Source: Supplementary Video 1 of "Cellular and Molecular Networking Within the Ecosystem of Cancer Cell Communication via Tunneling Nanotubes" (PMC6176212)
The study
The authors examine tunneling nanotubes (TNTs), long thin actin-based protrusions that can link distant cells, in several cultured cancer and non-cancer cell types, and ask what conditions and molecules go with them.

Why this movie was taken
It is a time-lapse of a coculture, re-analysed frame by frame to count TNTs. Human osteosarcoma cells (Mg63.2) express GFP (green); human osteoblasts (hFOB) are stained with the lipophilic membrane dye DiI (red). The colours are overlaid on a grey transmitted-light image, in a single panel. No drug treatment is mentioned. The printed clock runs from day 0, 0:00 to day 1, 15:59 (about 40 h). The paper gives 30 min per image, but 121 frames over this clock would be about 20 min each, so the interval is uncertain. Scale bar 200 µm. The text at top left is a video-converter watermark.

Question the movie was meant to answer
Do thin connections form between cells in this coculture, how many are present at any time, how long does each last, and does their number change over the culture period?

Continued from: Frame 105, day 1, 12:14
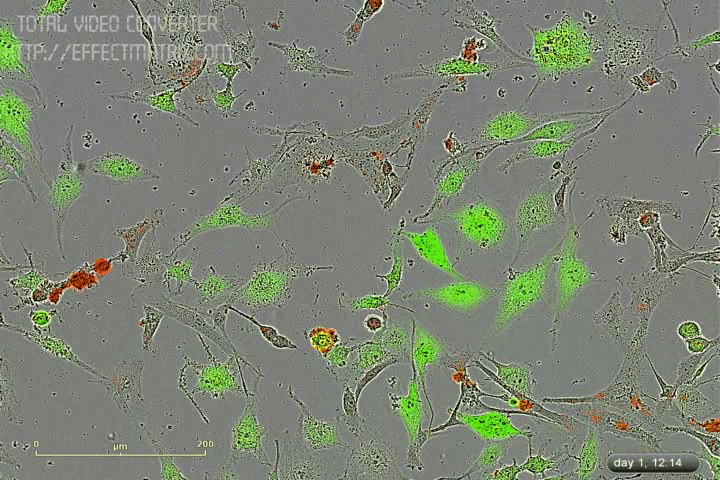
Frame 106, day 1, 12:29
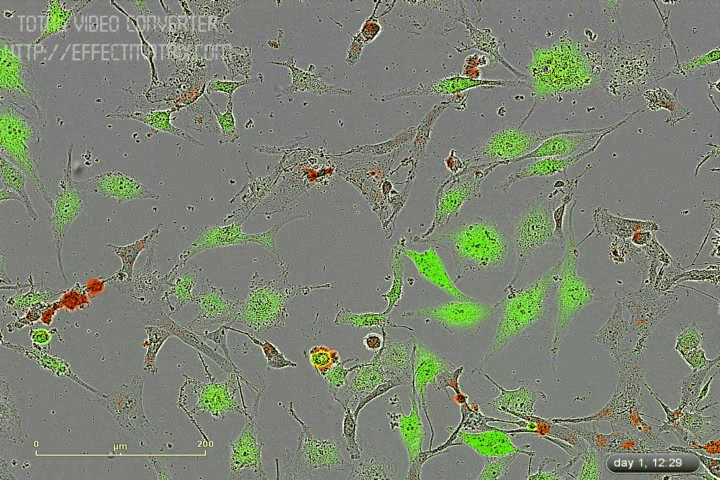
The osteoblasts of the lower cluster are pulling against one another, which both breaks and stretches their links. The diagonal osteoblast process withdraws its free end by roughly 50 µm, allowing for a shift of the whole field, much as a migratory tail recoils when its adhesion fails. The fan of the DiI-rich osteoblast nearby collapses into a stubby arm. Between the two DiI-rich clumps the gap widens by about 20 µm to roughly 105 µm, yet narrow arms still span it, so they lengthen under load as tethers would; ordinary cell arms remain possible. The GFP-positive bead again travels with its clump rather than along an arm, so no transfer is shown.

The recoiled upper-right osteoblast is flattening again, favouring reversible adhesion loss over death, and processes from the tumour trio still end near it. The right-hand tumour daughters are also flattening, as expected after mitosis, while the left DiI-rich lobes keep their shape, as an inert clump would.

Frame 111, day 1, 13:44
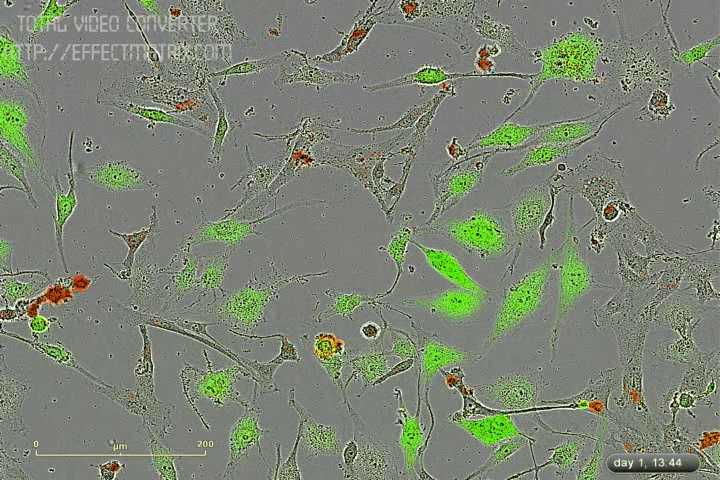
The osteoblasts of the lower cluster keep drawing one arm out under tension, making the clearest tether-like link now present. One DiI-rich osteoblast loses its lower-left anchor by 12:59, and its arms toward the other DiI-rich clump resolve into a single straight cable as the gap widens from roughly 105 to 170 µm. The GFP-positive bead stays beside the departing clump, so transport through the cable remains undemonstrated. Its thickness allows an ordinary cell arm.

A Mg63.2 spindle makes a similar link by moving away from the large tumour cell, stretching a process of about 100 µm that still reaches it. Under the tumour group, an osteoblast process thins to a thread by 13:29 and is no longer clear by 13:44, probably a released tail.

The upper-right osteoblast did not recover, as I had suggested: it compacts by 12:59 and stays round, away from the trio's processes, so mitosis or death is possible. The left DiI-rich lobes keep their shape and hardly move.

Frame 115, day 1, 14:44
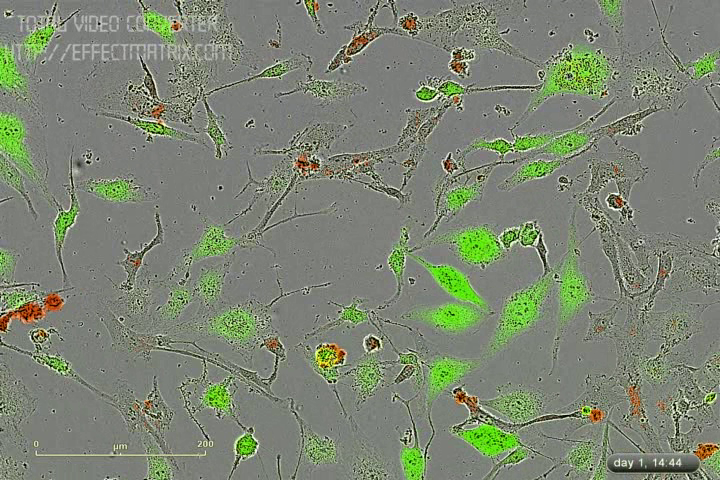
Mitosis dominates this hour, and it tests which thin links survive rounding. Three Mg63.2 cells go from spread to two-lobed: the spindle linked to the large tumour cell and one of the trio round up by 13:59 and show lobes by 14:29, while a weakly GFP-labelled cell beside the bright central one rounds by 14:29 and has two lobes by 14:44. A fourth, at the bottom, is now compact, probably entering mitosis.

The roughly 100 µm process to the large tumour cell persists throughout and is thicker toward that cell, so it may be the large cell's own arm rather than the spindle's tail, as I had suggested. The lower-cluster osteoblast cable also lasts, now slightly slack, with the GFP-positive bead still beside its clump, so no transfer is shown.

The rounded upper-right osteoblast respreads undivided and rejoins the trio's processes, so its rounding was neither death nor mitosis. The small round cell beside the left DiI-rich lobes loses GFP between 14:14 and 14:29, probably through membrane rupture at death. The lobes themselves begin to slide past it together, probably hauled by an attached osteoblast.

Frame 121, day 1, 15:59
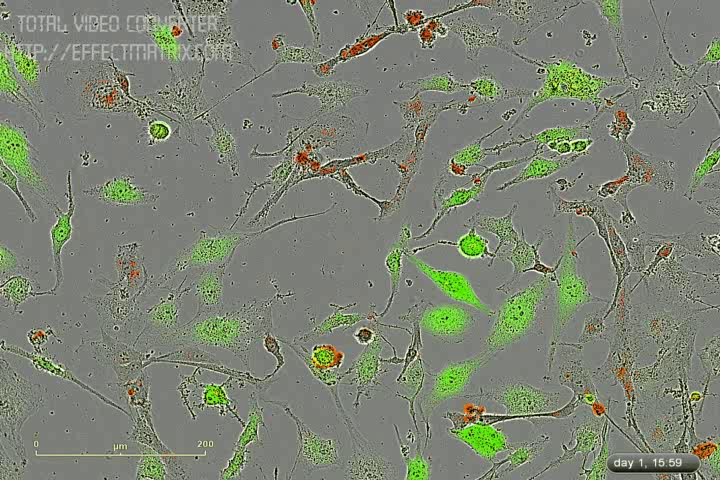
Mitotic rounding ends the recording by thinning a contact into a thin link. The bright central Mg63.2 cell, whose tapered tail already touched the spindle tumour cell beside it, contracts from about 15:29 and is round by 15:59, leaving that tail as a beaded process of roughly 50 µm. It is probably a retraction fibre left as the margin pulled in; division is not yet visible.

The bottom compact cell was indeed mitotic, with two lobes by 15:14 and spreading daughters by 15:59. Another trio cell rounds by 15:14 and becomes lobed. Its long arm, which had lain along a neighbouring tumour cell since about 5:59 on day 1, is continuous at 15:14 but by 15:29 has shortened and beaded, ending in a GFP-containing swelling. An upper-left spindle is newly round.

Daughter respreading shortens the process to the large tumour cell as one daughter advances toward it. The lower-cluster cable now ends in a broad, fan-shaped foot, favouring an osteoblast arm over a nanotube, and the GFP-positive bead remains by its clump. The left DiI-rich lobes leave the field together, probably carried by an attached osteoblast. Overall, migration and division explain most links here, and none shows cargo transfer.

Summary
Mg63.2 tumour cells and hFOB osteoblasts form a motile, dividing coculture in which adhesion, contraction and mitosis keep remaking contacts. At 0:00 most tumour cells were round. By 1:59 both types had attached, and osteoblasts were polarising into spindles. From 2:29, separating or migrating cells drew out threads of roughly 70–120 µm, which usually retracted or broke; the finest, about 90 µm long, was seen only at 4:29 and 4:59, and the osteoblast link at 8:29 failed by 9:59. An upper-centre tumour arm grew out to its sister cell by about 13:59 and broke by 22:29. Tumour cells divided from about 4:59 and osteoblasts from about 7:29, leaving probable cytokinetic necks and some threads that outlasted rounding. A few cells died, one losing its GFP within 15 minutes. As cells spread and multiplied, broad contacts and narrow processes became more common. On day 1, mitotic rounding and osteoblast recoil kept exposing retraction fibres, while one lower-cluster cable was stretched to about 170 µm by 13:44 and ended in a broad foot. Actomyosin tension probably drove much of this remodelling.

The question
The movie answers partly. Thin connections do form, but none is proven to be a nanotube, because open ends, actin content and lift off the substrate, which define one (PMC13237313), cannot be seen. Most links lasted an hour or less (2:29; 4:29–4:59; day 1, 8:14). Some lasted a few hours, such as a tumour process to a blebbed osteoblast (day 1, about 5:29–7:59). The two longest joined tumour cells: about 8.5 h (13:59–22:29) and at least 9 h (day 1, 5:59–15:14); both could be ordinary arms. I saw no clear link at 0:00, and usually one to a few notable candidates later. Narrow processes looked more numerous by the end, but GFP-positive cells or clusters also rose, from about 20 at 1:59 to about 33 late on day 1, and I made no systematic count of links. By the clock, images came every 30 min until 20:59 and mostly every 15 min after, so short links were easier to catch later. I saw no demonstrable cargo transfer; DiI can also pass between cells or stay in dead ones (PMC10353338), so shared dye alone would not prove it.

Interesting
First, the compact GFP/DiI body shows mixed signals at day 1, 4:29 but a GFP-rich centre with a DiI-rich rim by 11:29 and 15:59. Its DiI-bright part was already rounded and blebbed at day 0, 17:29, and GFP was retained to the end, so a rounded tumour cell may be coated by, or engulfing, a dying osteoblast; the reverse, or simple stacking, remains possible. Confidence is low to moderate; confocal stacks with lysosome and death markers would test it.

Second, some thin strands outlasted mitosis: an osteoblast thread (day 0, 11:59–13:29), a fine thread beside a dividing tumour cell (day 1, 9:59–10:59) and a roughly 100 µm process to the large tumour cell (day 1, 13:59–14:29). Links may persist through division, or these may be retraction fibres, a neighbour's arm or leftover tails. Persistence is fairly certain, continuity is not; differently labelled membranes and photobleaching across the link would help.

Third, osteoblasts collapsed and respread without dividing (day 0, 21:59–22:29; day 1, 10:44–11:14; 12:59–14:44). This suggests contractile tension periodically overcomes adhesion. I am confident of the behaviour, less of the cause; traction microscopy with ROCK or myosin II inhibition would test it.

